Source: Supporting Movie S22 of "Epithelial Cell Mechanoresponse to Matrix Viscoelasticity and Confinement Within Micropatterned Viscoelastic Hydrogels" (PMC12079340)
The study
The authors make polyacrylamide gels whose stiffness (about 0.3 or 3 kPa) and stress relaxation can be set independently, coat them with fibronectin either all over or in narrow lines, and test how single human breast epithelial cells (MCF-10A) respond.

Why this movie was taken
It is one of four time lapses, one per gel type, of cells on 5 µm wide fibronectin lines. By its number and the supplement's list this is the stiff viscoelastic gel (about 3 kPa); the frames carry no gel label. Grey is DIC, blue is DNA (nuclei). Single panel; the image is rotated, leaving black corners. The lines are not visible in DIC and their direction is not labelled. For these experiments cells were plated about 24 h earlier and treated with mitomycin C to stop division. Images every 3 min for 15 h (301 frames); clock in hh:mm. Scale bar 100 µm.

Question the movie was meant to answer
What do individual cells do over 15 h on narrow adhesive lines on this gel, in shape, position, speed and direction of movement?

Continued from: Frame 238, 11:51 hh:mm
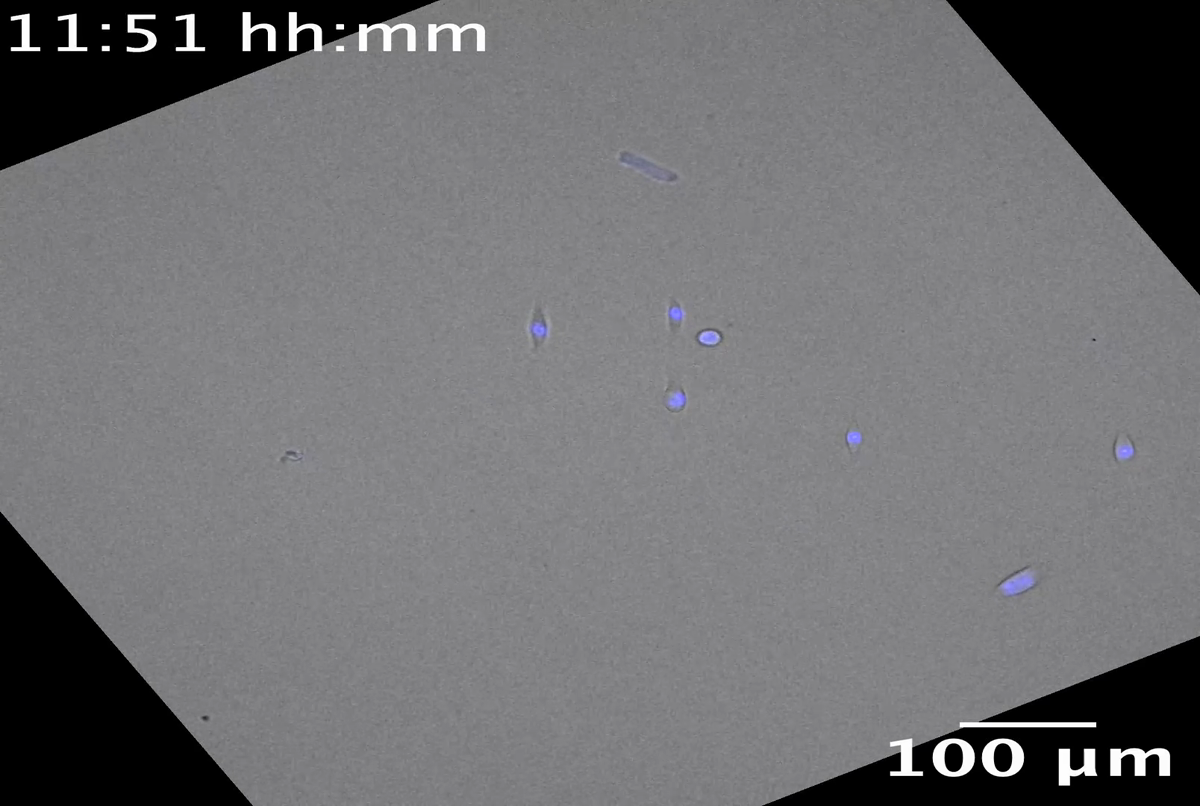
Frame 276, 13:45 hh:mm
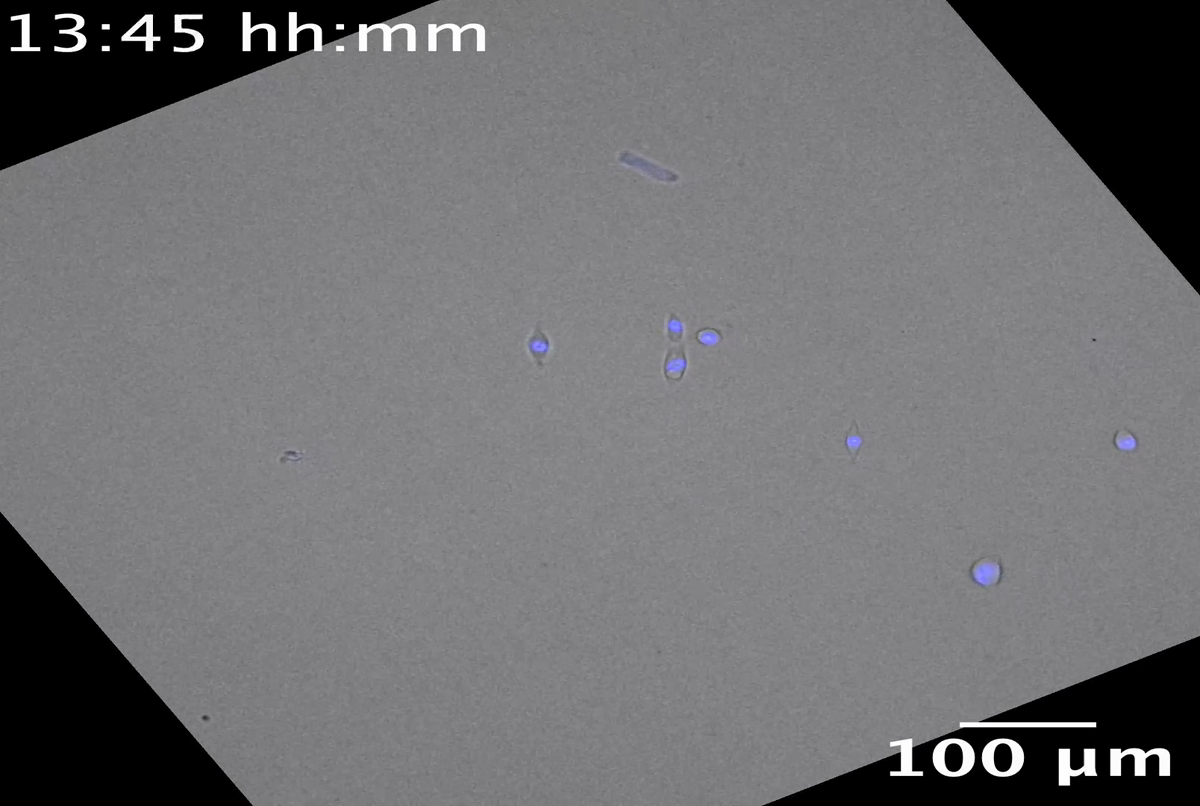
The large round MCF-10A cell leaves its track and comes back to it in stretch-and-contract cycles. It pulled in from its oblique shape and shifted about 24 µm by 12:09, ending some 45 µm off its track and within about 8 µm of where it sat at the start. It stalled there until 12:48, then stretched again by 13:06, jumped back nearly 30 µm in 21 min and rounded, regaining its track by about 13:40. Release of one end under myosin II tension fits; the repeat visit suggests a second adhesive place, either another line or an off-pattern patch.

The central cell approaches the spindle ahead on its line at about 0.3–0.4 µm/min, with a half-hour pause from 12:00, while the spindle creeps toward it until about 13:30, bringing them almost into contact without a turn yet. Its nucleus lies obliquely beside a clear, rounded inclusion, probably a vacuole that dents it; nothing suggests mitosis.

The upper outer cell's longer point switched sides, then both ends tapered while its nucleus moved barely 5 µm, supporting competing fronts. The leftmost cell shortened, then travelled about 22 µm after 12:48. The edge cell finally followed its point by about 9 µm and rounded, so its protrusion had delayed rather than failed travel.

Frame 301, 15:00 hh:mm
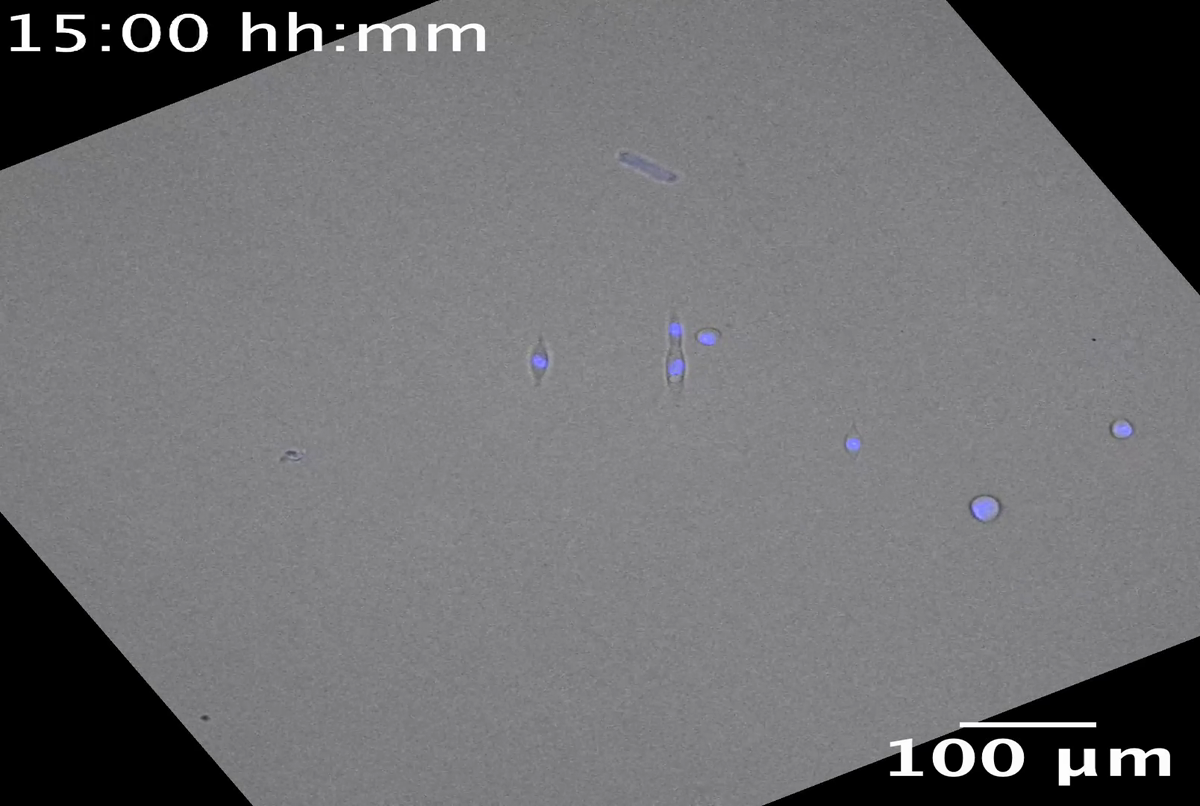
The large round MCF-10A cell travels along the common axis again, on the same track it used before its detour. It first stretched along the axis behind a broad front and tapered rear while its nucleus advanced only about 8 µm by 14:09. By 14:24 it had pulled in and jumped about 24 µm, then ran on as a compact body at about 1.1 µm/min. Probably myosin II tension released the rear, as before.

The two cells on the central line have met end to end since about 14:05 and have lengthened, yet their nuclei stay about 38–41 µm apart. They block each other without passing; the central cell's nucleus has since shifted back about 9 µm and the spindle's has followed by about 6 µm, with the cells still touching. The outward points and this small retreat could signal early repolarisation, while a cadherin junction may be holding them together.

The leftmost cell advanced about 21 µm while compact, then stalled as a two-ended spindle, and the upper outer spindle barely moved, again fitting competing fronts. The edge cell crept about 14 µm while rounded, then stopped. The small round cell has stayed put, so cells on one gel behave very differently.

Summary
MCF-10A cells move along one shared axis, which fits integrin grip on fibronectin lines: adhesion sets the path, while each cell's front-rear polarity sets direction. All began poorly spread, but the central cell was already following a protrusion by 00:03. It travelled at about 0.3–1.9 µm/min, compact and round for most of the first half and longer later, and reversed near 03:18, 06:27 and 09:20. The upper outer cell reversed between 02:21 and 04:15, migrated in bursts, then became a slow spindle after 10:00. Other cells alternated between rounding, two-ended elongation and short moves; the small round cell stayed put. The large round cell joined the axis around 05:00, shed a stuck tail by 09:57, left the axis from about 11:20 and was back on the same track by about 13:40. Opposing adhesions probably hold the spindles, and myosin II tension probably drives sudden rear release, but neither adhesions nor forces were imaged. From about 14:05 the two cells on the central line met end to end.

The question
The movie answers this partly. Distances allow for the picture being stretched about 1.5-fold across the cells' axis. Cells switch between compact and spindle shapes, and most travel is along one axis. Speed ranges from near zero to about 1.9 µm/min, with jumps near 2.5 µm/min when the large cell's rear releases. Direction reverses repeatedly in the central cell: its path exceeded 700 µm, yet it ended about 30 µm from its start. The upper outer cell ended about 250 µm away and the leftmost where it began. Frames 02:21 and 06:09 show travel and reversal; 11:51 and 15:00 show spindles. In the companion stiff elastic movie many cells are far longer, thinner spindles, but one movie per gel, seven cells and hidden lines mean stress relaxation cannot be credited.

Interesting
The central cell is fastest when compact (about 1.1 µm/min on average) and slows as it lengthens. Its adhesions may then be small and short-lived. Compactness is not sufficient: the small round cell and the edge cell are compact yet hardly move. I am fairly sure of the association in this one cell, less of the cause; imaging paxillin and actin, with traction microscopy and mild myosin inhibition, would test it.

Five axial tracks lie about 100, 130, 98 and 102 µm apart, and companion patterned movies show most tracks about 104 µm apart, so neighbouring lines are probably about 100 µm apart; the 130 µm gap is unexplained. The large round cell's other resting place, about 45 µm off its track and used both at the start and again after 12:09, would then lie between lines, suggesting off-pattern adhesion. This is tentative; labelled fibronectin would show it directly.

The two cells on the central line stay in contact at the end, both lengthened with outward points, and the central nucleus has edged back by about 9 µm. They may be forming an E-cadherin junction that repolarises them, or simply blocking each other. Confidence is low, because the movie stops there; longer imaging with labelled E-cadherin and a Rac sensor, with and without blocking antibody, would separate these.

